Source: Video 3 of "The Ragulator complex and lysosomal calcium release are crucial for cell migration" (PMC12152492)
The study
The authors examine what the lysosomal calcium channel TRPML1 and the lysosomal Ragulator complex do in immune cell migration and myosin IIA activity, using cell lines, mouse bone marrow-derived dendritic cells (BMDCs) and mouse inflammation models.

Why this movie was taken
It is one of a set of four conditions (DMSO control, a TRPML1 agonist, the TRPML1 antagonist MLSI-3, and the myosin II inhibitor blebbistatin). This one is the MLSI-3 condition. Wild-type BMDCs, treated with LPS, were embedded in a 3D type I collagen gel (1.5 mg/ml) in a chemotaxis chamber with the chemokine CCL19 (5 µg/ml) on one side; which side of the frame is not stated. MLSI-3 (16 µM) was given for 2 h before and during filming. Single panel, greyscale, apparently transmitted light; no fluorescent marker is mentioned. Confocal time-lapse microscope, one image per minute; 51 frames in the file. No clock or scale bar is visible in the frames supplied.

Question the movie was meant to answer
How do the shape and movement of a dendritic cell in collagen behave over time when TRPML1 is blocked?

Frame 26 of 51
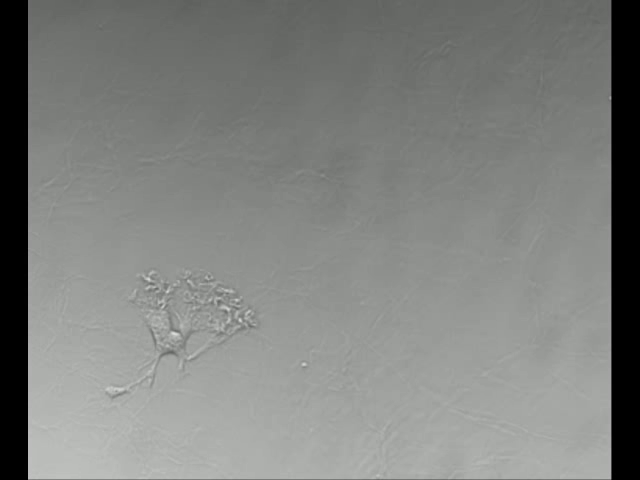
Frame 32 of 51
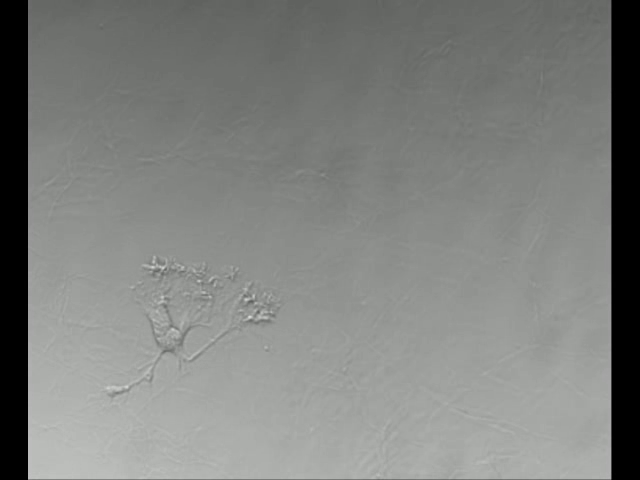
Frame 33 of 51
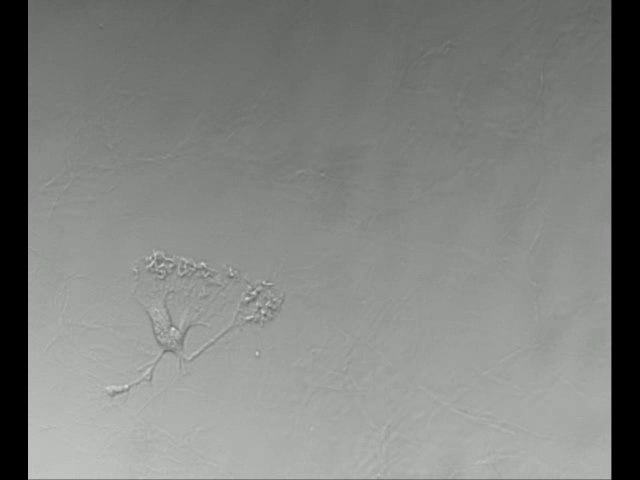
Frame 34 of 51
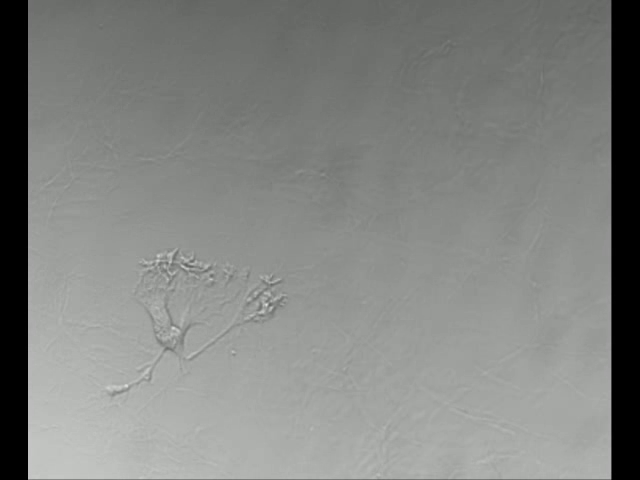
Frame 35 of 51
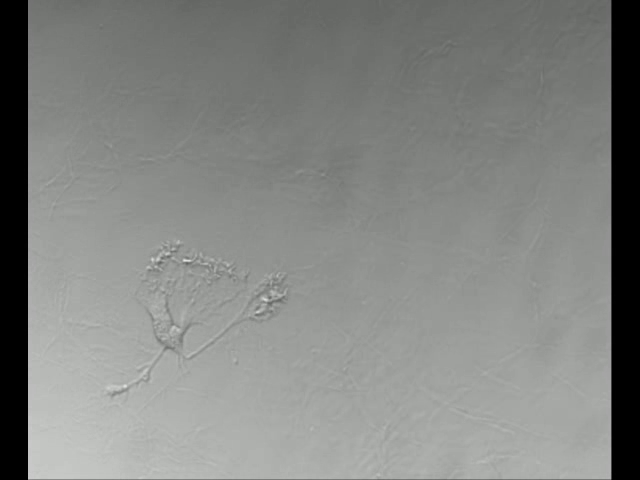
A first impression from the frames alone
Arms appear to be carved out by loss of veil, leaving ribs, rather than grown as processes. Seen: three times a sheet-like region loses its veil and leaves a cord. The fan flank becomes the outer strand (frames 22-26). The upright lobe acquires a thick inner margin (frames 36-39). The faint, radially streaked sheet between them recedes and leaves a rod-like middle arm (frames 39-46). Inference: the branched shape under MLSI-3 may come from ribs that are left uncollected after lamella loss, so the defect would lie in resorbing the ribs and not in making too many protrusions. The notes describe the separate events but not this common rule.

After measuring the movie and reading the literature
Immune cell's arms are drawn out, then thinned
In one dendritic cell filmed with its lysosomal calcium channel blocked, the longest arm formed as a ruffling tip crept over new ground while the thin sheet behind it narrowed to a cord, and a similar side arm in one untreated cell was pulled back within about ten frames.

What could not be tested comes first: there is no 3D membrane marker, no myosin signal and one usable branched cell under MLSI-3, so cause and mechanism stay open.

A dendritic cell in collagen advances behind ruffling sheets. The first reader proposed that, with TRPML1 blocked, long arms are not grown but are ribs left when sheets vanish, so that the fault lies in clearing ribs.

Of the three events named, one is confirmed by measurement. Across the outer strand, textured sheet gives way to a line in order from base to tip: about frame 23 near the elbow, 29 at 50 px, 32-37 at 65 px, 40 at 80 px. At 65 px two edges converge into one cord. Texture beside it falls about sevenfold in frames 23-34 while the gel stays in focus. The middle arm appears by eye as a sheet recedes in frames 39-46, but texture in that sheet stayed flat then (4.5 to 5.0) and had fallen earlier, by frame 33. The upright lobe is different: its margin bounds the lobe the body later enters.

'Rather than grown' is wrong for the outer strand. Only 42% of its final length lies on ground occupied by frame 22 and 53% by frame 26; the rest was reached up to frame 46. It was both drawn out and thinned. The proximal middle arm lies on earlier ground.

By eye, two of five other movies show a split front leaving a stalk, and both clear it. In V6 (DMSO) a fan splits at frames 9-11 and its side arm collapses at 22-24, though the arm partly re-extends in between. In V2 (agonist) a side lobe shrinks to a blob nearly gone by frame 17. So the cord is not peculiar to MLSI-3. Persistence might be: the V3 strand lasts at least 25 frames. But that is one of two MLSI-3 movies; the in-focus cell of V5 shows none.

The clock also counts against it. The Fig 1H panel labelled 0:15 resembles frames 43-47 (by eye), so 25 frames may be only 8-9 minutes, no longer than V6's arm.

The paper reports 'multiple branches', and its review file suggests an inability to retract former extensions. Unretracted competing protrusions are known in dendritic cells (PMC7265309). What remains new is the sheet-to-cord sequence in one strand of one cell. Falling tail-bulb texture and residual texture mean a thinned or defocused sheet is not excluded. Scoring arm lifetime in checked minutes, over many cells in 3D, would decide.

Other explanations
1) Pure carving of ribs from an existing sheet (first reader): for, proximal middle arm on old ground, base of outer strand; against, about half of the outer strand on new ground, tip still advancing, and sheet B texture flat over f39-46. About 10% as a general rule. 2) Pure growth of new processes, cord first: against, texture precedes the cord at each distance and two edges merge at 65 px; for, the V6 arm partly re-extends. About 7% for the outer strand. 3) Veil leaves the focal plane or thins below contrast: for, single plane, falling tail-bulb texture, residual texture of 2-4 above background; against, gel focus stable and the neighbouring cord in focus. About 18% as the main cause. 4) Cords follow collagen fibres: faint lines lie near the strand's path before the tuft arrives; compatible with the best reading, untested.

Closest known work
Nearest opened: PMC7265309 (passages): dendritic cells with CCL19 insert several protrusions and retract all but one; microtubule loss gives entanglement through defective retraction of lateral protrusions, and competing protrusions keep migrating. Same: cell type, chemokine, competing arms not retracted. Differs: perturbation; no sheet-to-cord sequence in the passages read. PMC4848558 (opened, passages): cites Rho-deficient macrophages as highly branched 'largely due to impaired lamellipodial retractions' and shows monocyte planar protrusions in collagen being resorbed. Differs: cell, gene loss. Its source PMC4215254 could not be opened. Abstracts only, not opened: PMC8714070 (neuronal branches from lamellipodia or growth-cone splitting collapse soon), PMC5614560 (lamellar neutrophil pseudopods), PMC13503823 (VPS34-PIKfyve-TRPML1-myosin II in T cells), PMC8487646 (Rab7b, lysosomes, myosin II in dendritic cells). Left as new: only the base-to-tip sheet-to-cord sequence in one strand of one MLSI-3 cell.

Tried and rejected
Drift or refocusing as the whole cause: gel stays in focus, though cell texture falls. Cord-before-sheet growth of the outer strand: rejected. Pure carving of the outer strand: rejected. Three equivalent events: rejected (and a check does not confirm sheet loss for the middle arm in f39-46). Cord formation specific to MLSI-3: rejected by V6 and V2. Tip distances in a check (s99) were contaminated by the frame border and not used. The V6 tracking in a check followed the cell body only; arm lifetimes in V6 and V2 were read by eye.

